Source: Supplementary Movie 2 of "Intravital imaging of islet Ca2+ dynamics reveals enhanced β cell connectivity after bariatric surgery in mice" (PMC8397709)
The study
The authors transplant reporter islets into the anterior chamber of the eye of male mice on a high-fat, high-sugar diet, then perform vertical sleeve gastrectomy or sham surgery. They image the same islets before and for weeks after surgery, with the mouse under isoflurane.

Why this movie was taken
It is one of six example recordings of islet calcium activity. It shows one islet from an Ins1Cre:GCaMP6f donor, whose β cells express the calcium sensor GCaMP6f (green, brighter when cytosolic calcium rises). It is a single view from a spinning disk confocal microscope (x20 water-dipping objective). Recordings were made at 3 frames per second, at a mean blood glucose of about 12.5 mmol/L; focus was adjusted by hand to counteract movement. The file has 36 frames; its playback interval is not stated, and there is no printed clock or scale bar. The order of the movies suggests a sham-operated animal at week 4, but this is not certain.

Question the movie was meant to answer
Does β-cell calcium change over time in this islet, and if so where and over how much of it?

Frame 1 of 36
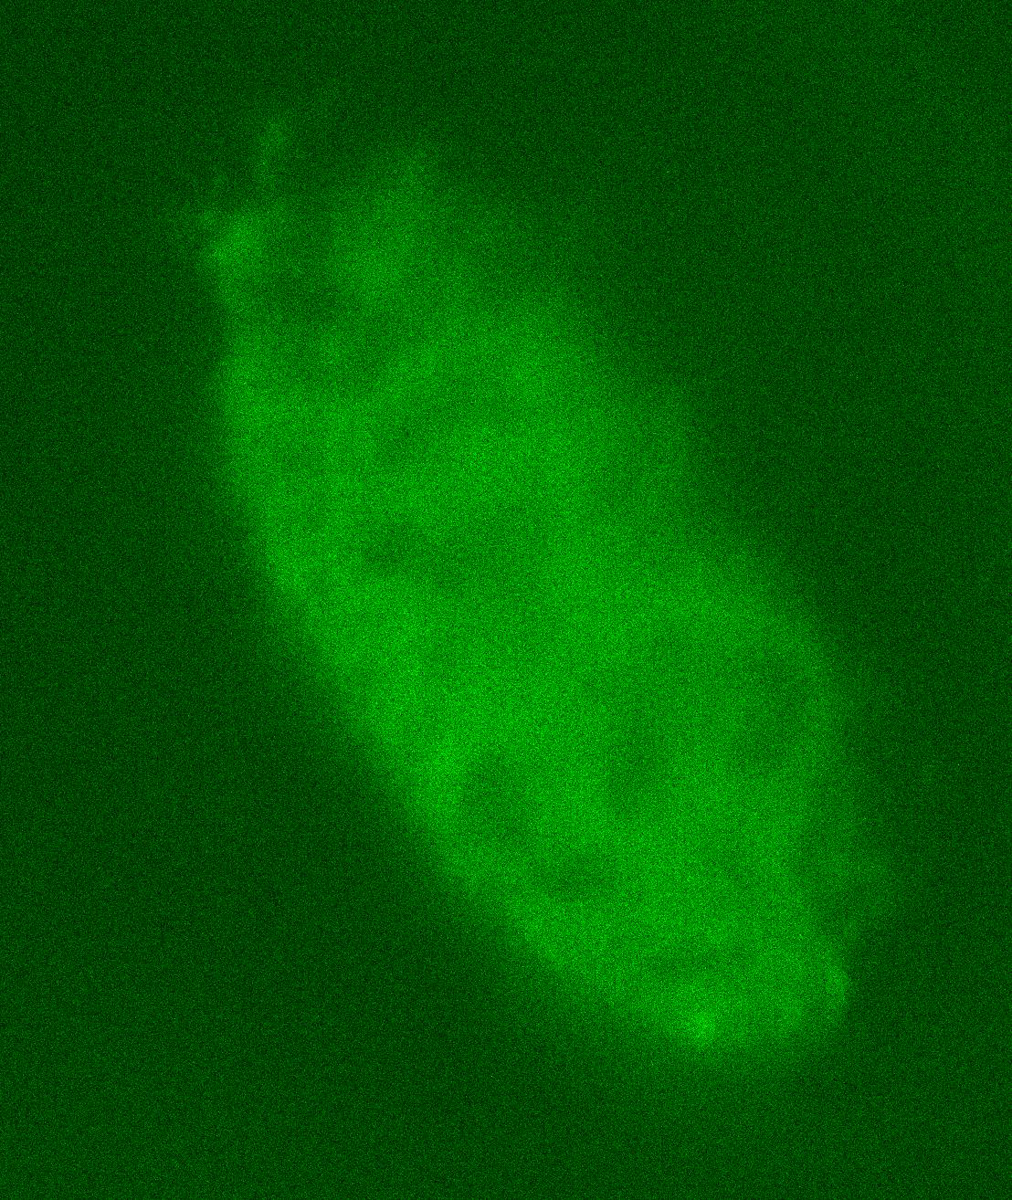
This islet is a cluster of mostly β cells that has engrafted in the anterior chamber of a living mouse's eye, where iris vessels normally grow in and supply it with blood. From other work, a β cell senses glucose by metabolising it: the rising ATP/ADP ratio closes K-ATP channels, the membrane depolarises, voltage-gated calcium channels open, and the calcium that enters triggers insulin exocytosis. Gap junctions of connexin 36 couple neighbouring β cells, so calcium rises can spread as waves or occur almost together across the islet. At about 12.5 mmol/L glucose, β cells would be expected to be active, although isoflurane and a high-fat, high-sugar diet may blunt them. The recording asks whether calcium changes here, and whether any rise stays local or recruits the whole islet.

At this moment β cells throughout the islet show a moderate, fairly even GCaMP6f signal, with no region standing out as a wavefront. A small spot at one pole and a patch at the other are somewhat brighter, perhaps cells with higher calcium or more sensor. The dim gaps are probably vessels or non-β cells, which lack the sensor. One frame cannot separate resting calcium from a sustained plateau, so this serves as the reference.

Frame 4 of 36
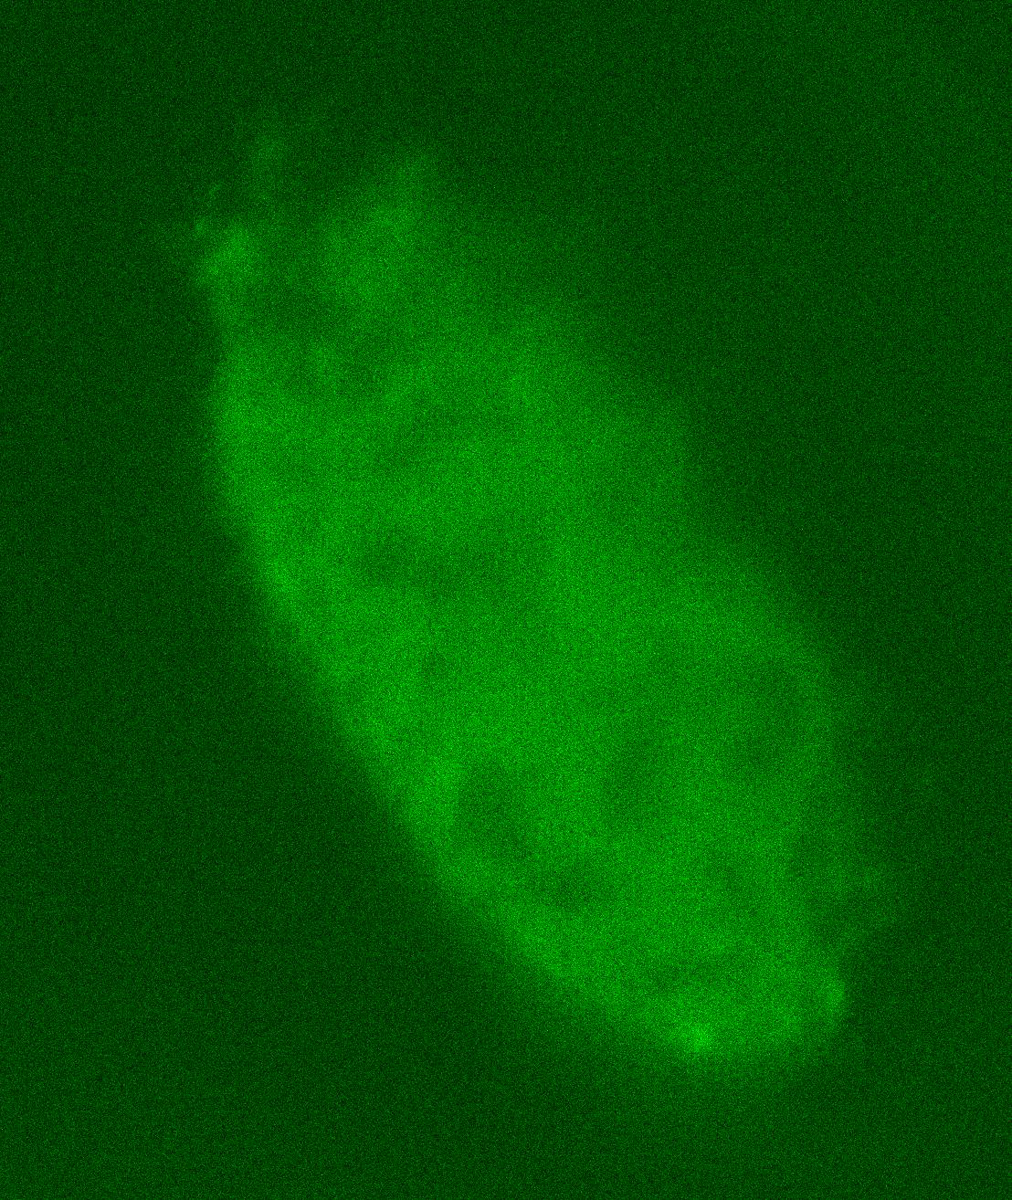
The β cells show no calcium event over these frames: no cell group lights up, and no front crosses the islet. GCaMP6f dims by roughly a tenth at a similar rate in most of the islet, and the bright cells at both poles keep their place, as do the dim gaps. Coupled β cells drifting down together could look like this, but the empty space around the islet dims in the same frames, where there are no β cells to report calcium. The shared fall is therefore more probably a fluctuation in illumination or detection than a change in the cells, and it leaves their calcium level essentially flat.

The persistence of the bright spots makes brief local transients a less likely explanation for them; they are more probably cells with more sensor, or with steadily higher calcium. Whether the β cells are at rest or on a plateau is still open.

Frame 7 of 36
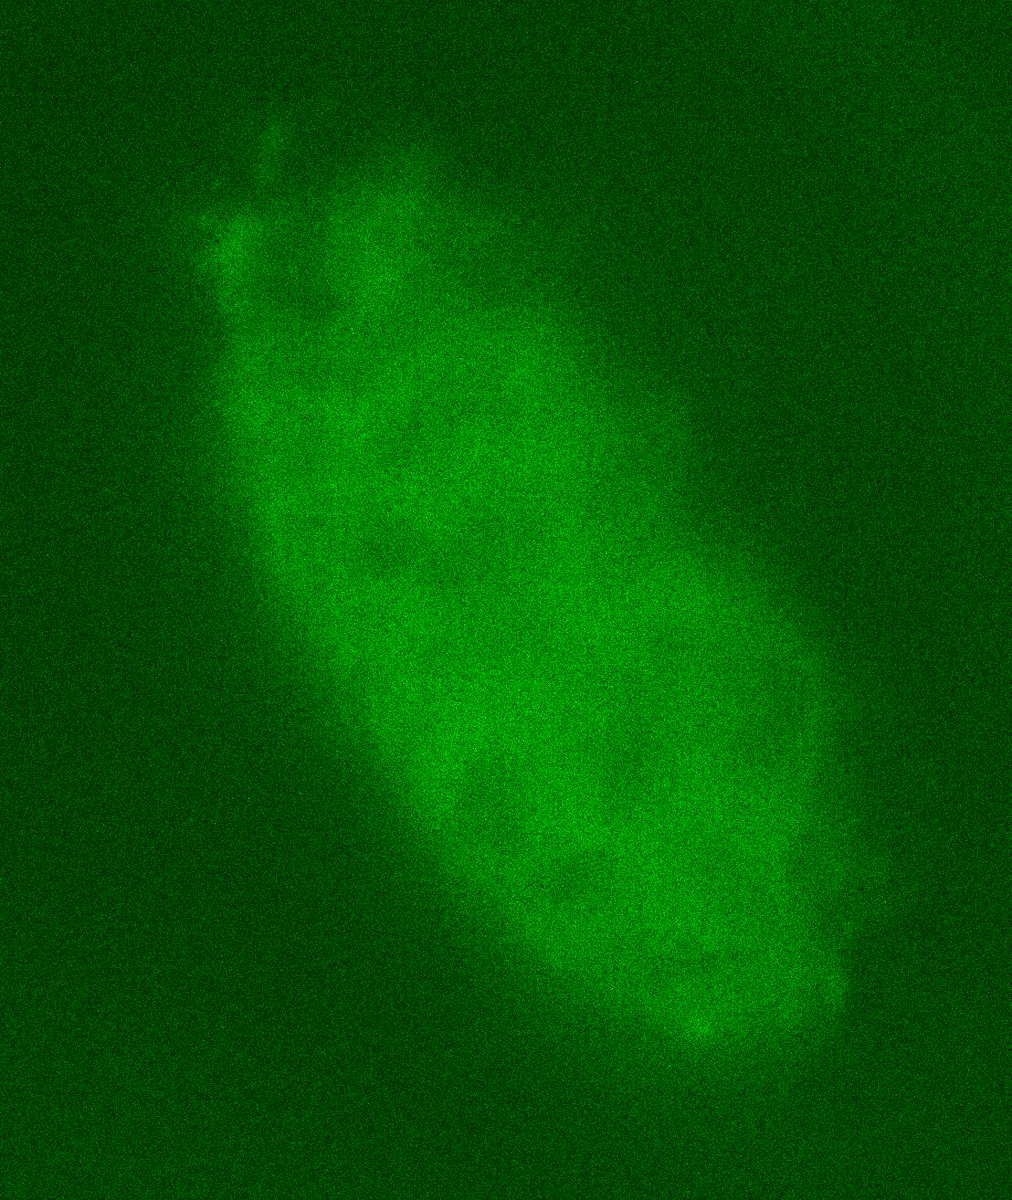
The β cells hold a steady level: no cell group switches on, no wave starts, and GCaMP6f in the islet body stays about as bright as before. The slight shared dimming noted earlier does not clearly continue, which makes a progressive fall in calcium, or steady bleaching, a little less likely as its cause.

The one visible change comes abruptly in the last frame, when the bright cell at the lower pole fades while the dim vessel-like gaps and the islet margin lose their sharpness. Calcium leaving one cell would not blur its surroundings, so the islet has more likely moved out of the focal plane, perhaps with breathing or refocusing, and that fading should not be read as the cell becoming less active.

Coupled β cells could look this uniform either at rest or on a sustained plateau, and these frames still do not separate the two.

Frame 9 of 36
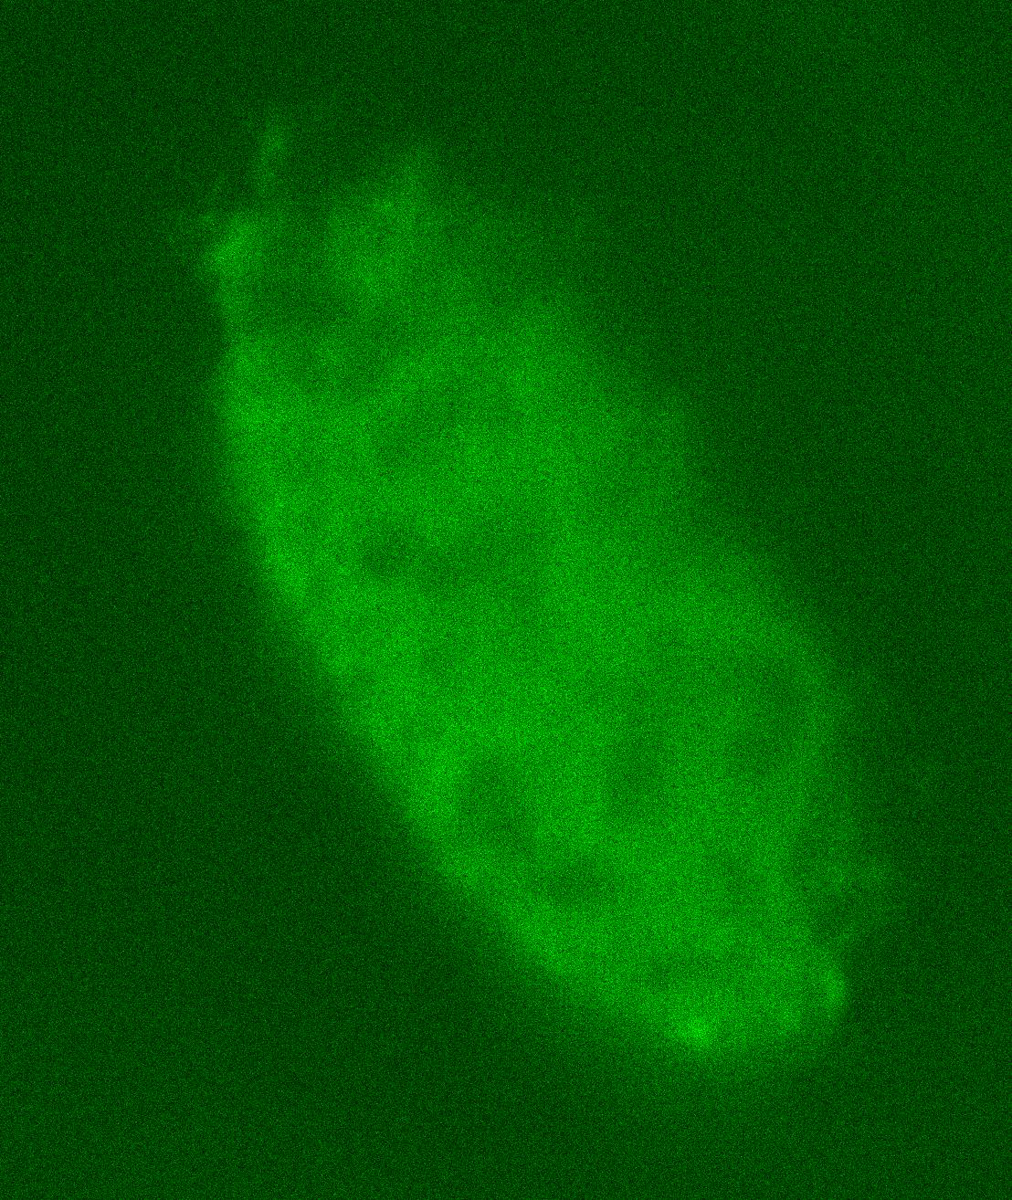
The β cells still show no calcium event: no group of cells rises on its own, no wave crosses the islet, and GCaMP6f in the islet body stays close to its earlier level. The bright cell at the lower pole recovers within a single frame, together with the sharpness of the islet margin and the dim vessel-like gaps, and then holds. Because cell and surroundings return together, the earlier fading is now best explained by the islet leaving the focal plane and coming back, not by calcium falling and rising in that cell. The slightly brighter rim of β cells along one flank fits the same explanation.

The gaps reappear in the same places, as expected of fixed structures such as vessels or sensor-free cells, and less so of β cells that fall silent for a moment. The coupled β-cell network therefore probably remains in one steady state, but whether that is rest or a sustained plateau stays unresolved.

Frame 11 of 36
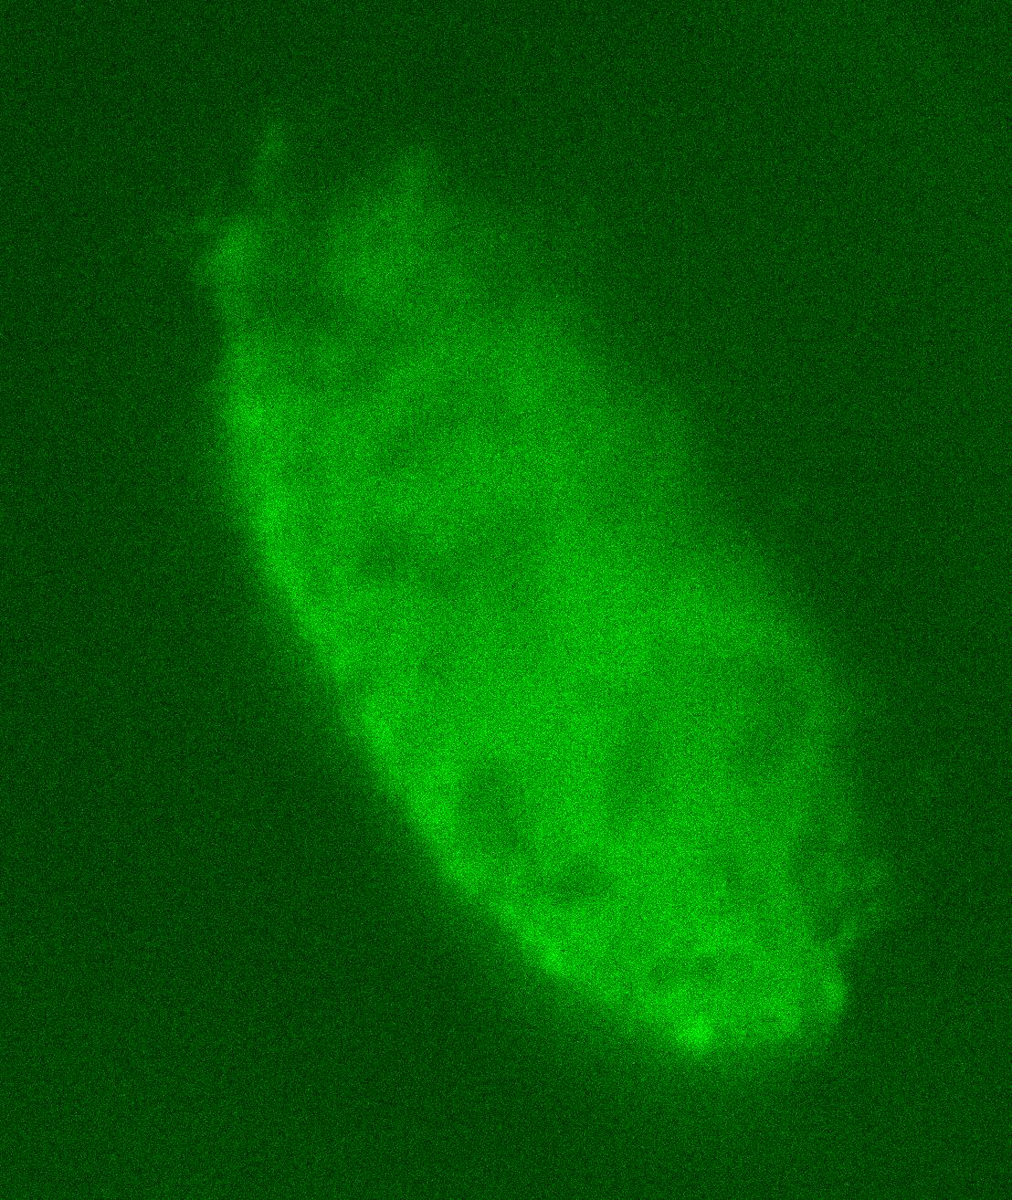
Β cells in the middle and lower islet and along one flank appear to start raising their calcium together. At frame 10 GCaMP6f gains a little, under a tenth, in the mid-islet interior and a flank band, while the lower-pole cells have not changed; at frame 11 the gain reaches about a quarter across the lower half, with the lower pole now included. The upper third gains only a few per cent. This is the first change that builds over successive frames and differs between regions. If it is calcium, the likely source is entry through voltage-gated channels as β cells depolarise, with gap junctions spreading the depolarisation among neighbours. The onset is broad, with no sharp front and no single cell that clearly leads.

Focus remains an alternative for the flank, whose margin sharpens at the same time. However, the β-cell interior between the vessel-like gaps brightens too, which sharpening alone would not readily produce, and the empty space around the islet does not brighten to match. A calcium rise is therefore likely; continued brightening, or spread toward the upper pole, would support it.

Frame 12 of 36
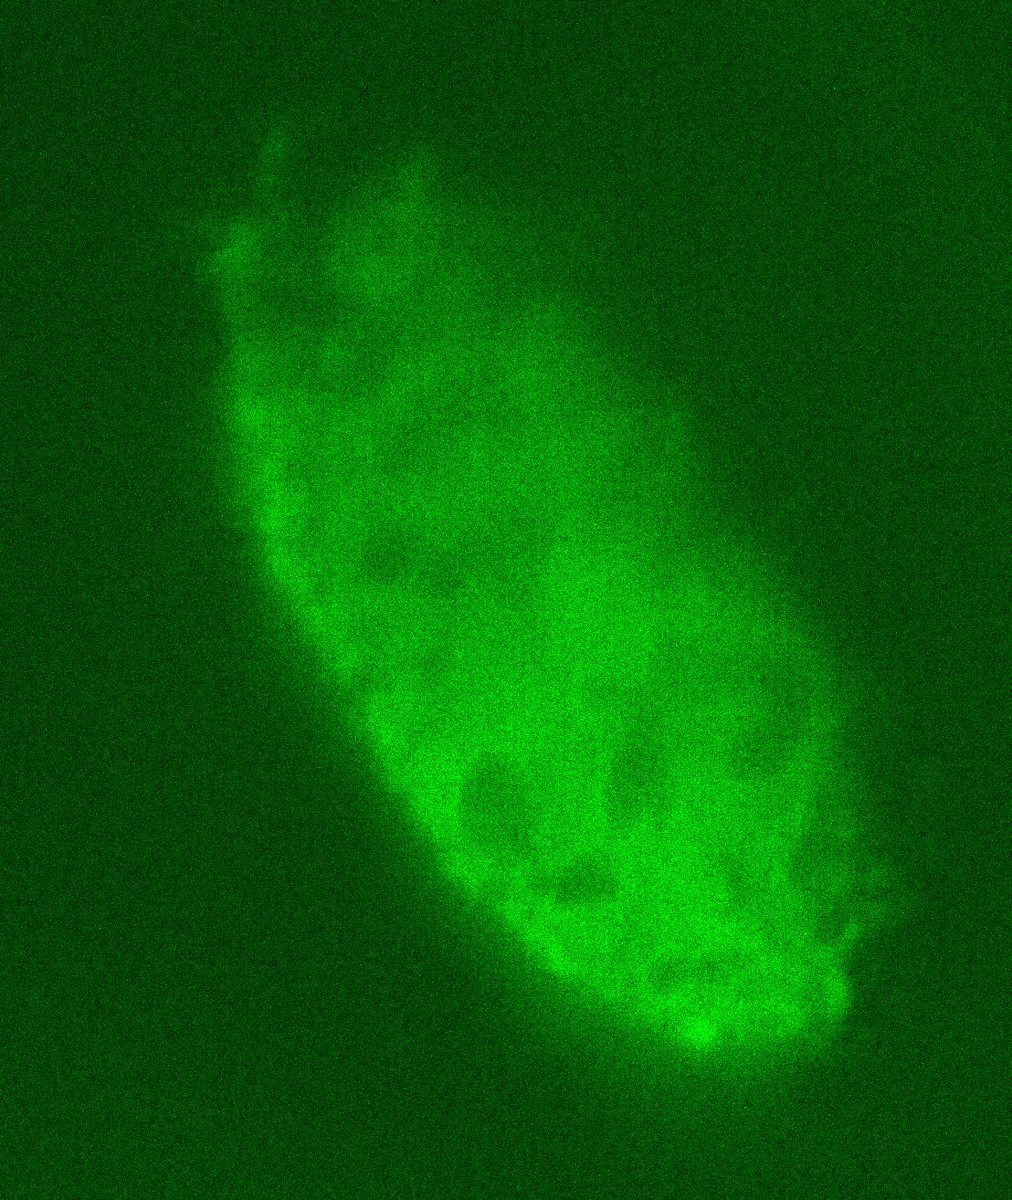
Β cells in the lower half of the islet brighten for a third successive frame, which makes a shared rise in cytosolic calcium the best reading. GCaMP6f is now about 60% above its starting level in the cells near the lower pole and about 35–45% above it at mid-islet, while the upper third has gained little more than a tenth. The increase fills the broad interior as well as the margin. Mid-islet is less far along its rise than the lower half, so the response may be reaching those cells slightly later; the activity fades out beyond them and has not recruited the upper pole.

Such a shared rise would fit β cells depolarising as a gap-junction-coupled group, with calcium entering through voltage-gated channels. Why the upper cells lag is a guess: they may be less excitable or less well coupled, or a wave may not have reached them.

The gaps stand out more, as expected if sensor-free structures lie among brightening β cells. Their edges and a thin process on the far flank also sharpen, so focus may add to the gain, but it is unlikely to produce a change this large.

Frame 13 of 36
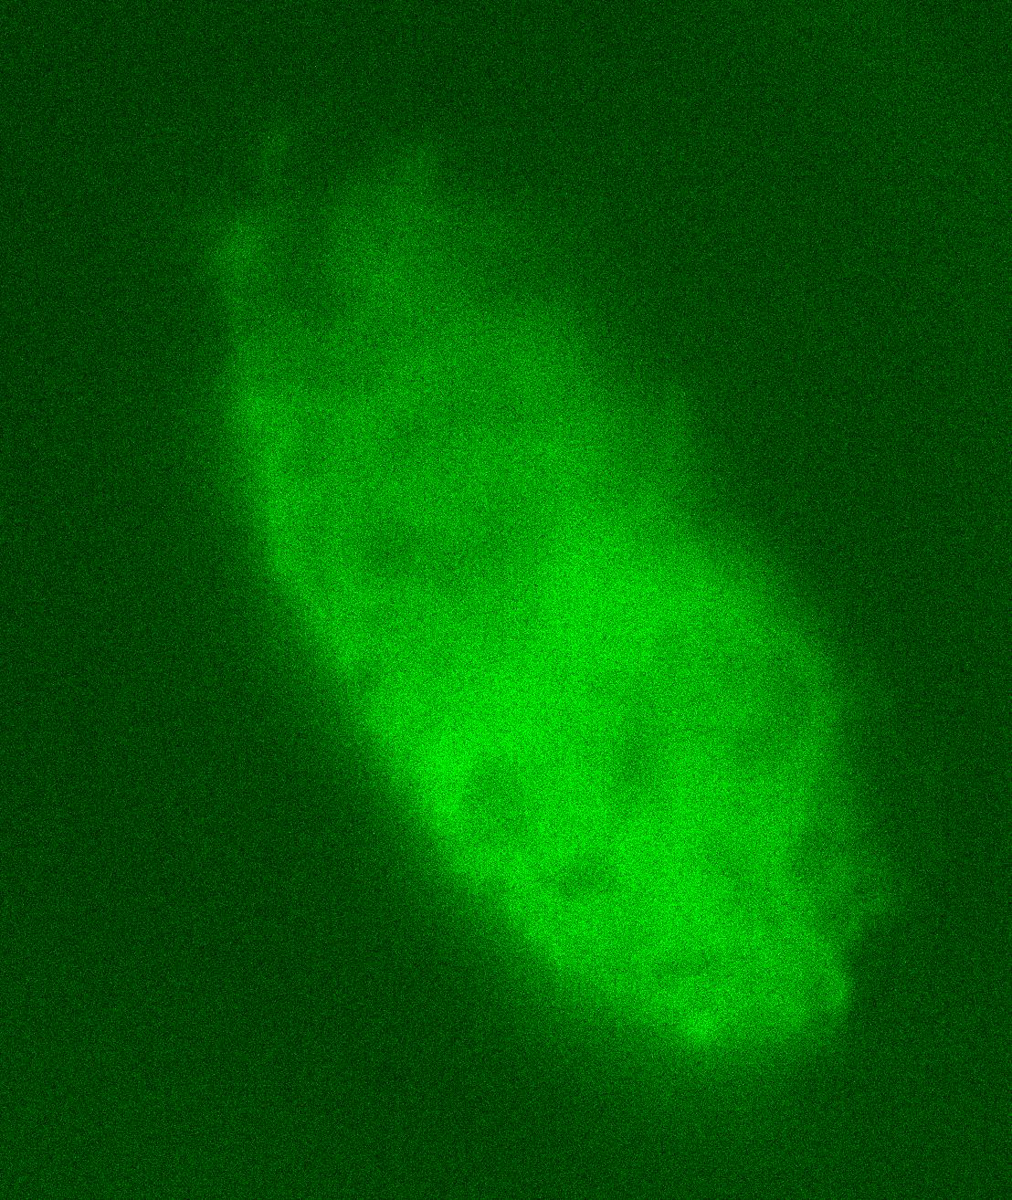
Β cells at mid-islet now probably catch up with the lower half in raising their calcium. GCaMP6f climbs further in the broad interior above the vessel-like gaps and in a group of cells on the flank beside the largest gap, to about 70–80% above its starting level. The islet loses focus in this same frame: the gaps fill in, the margin softens, and the bright cell at the lower pole fades, as it did in the earlier focus slip. That earlier slip, however, raised the interior by less than a tenth, so blur or light from another depth would explain only part of the present gain.

The upper third changes little, so the response has not visibly recruited the whole islet. Coupled β cells depolarising as a regional group remain the likeliest source. A delay of about a frame between the lower half and mid-islet would fit depolarisation spreading through gap junctions, but no front can be followed while the plane is moving.

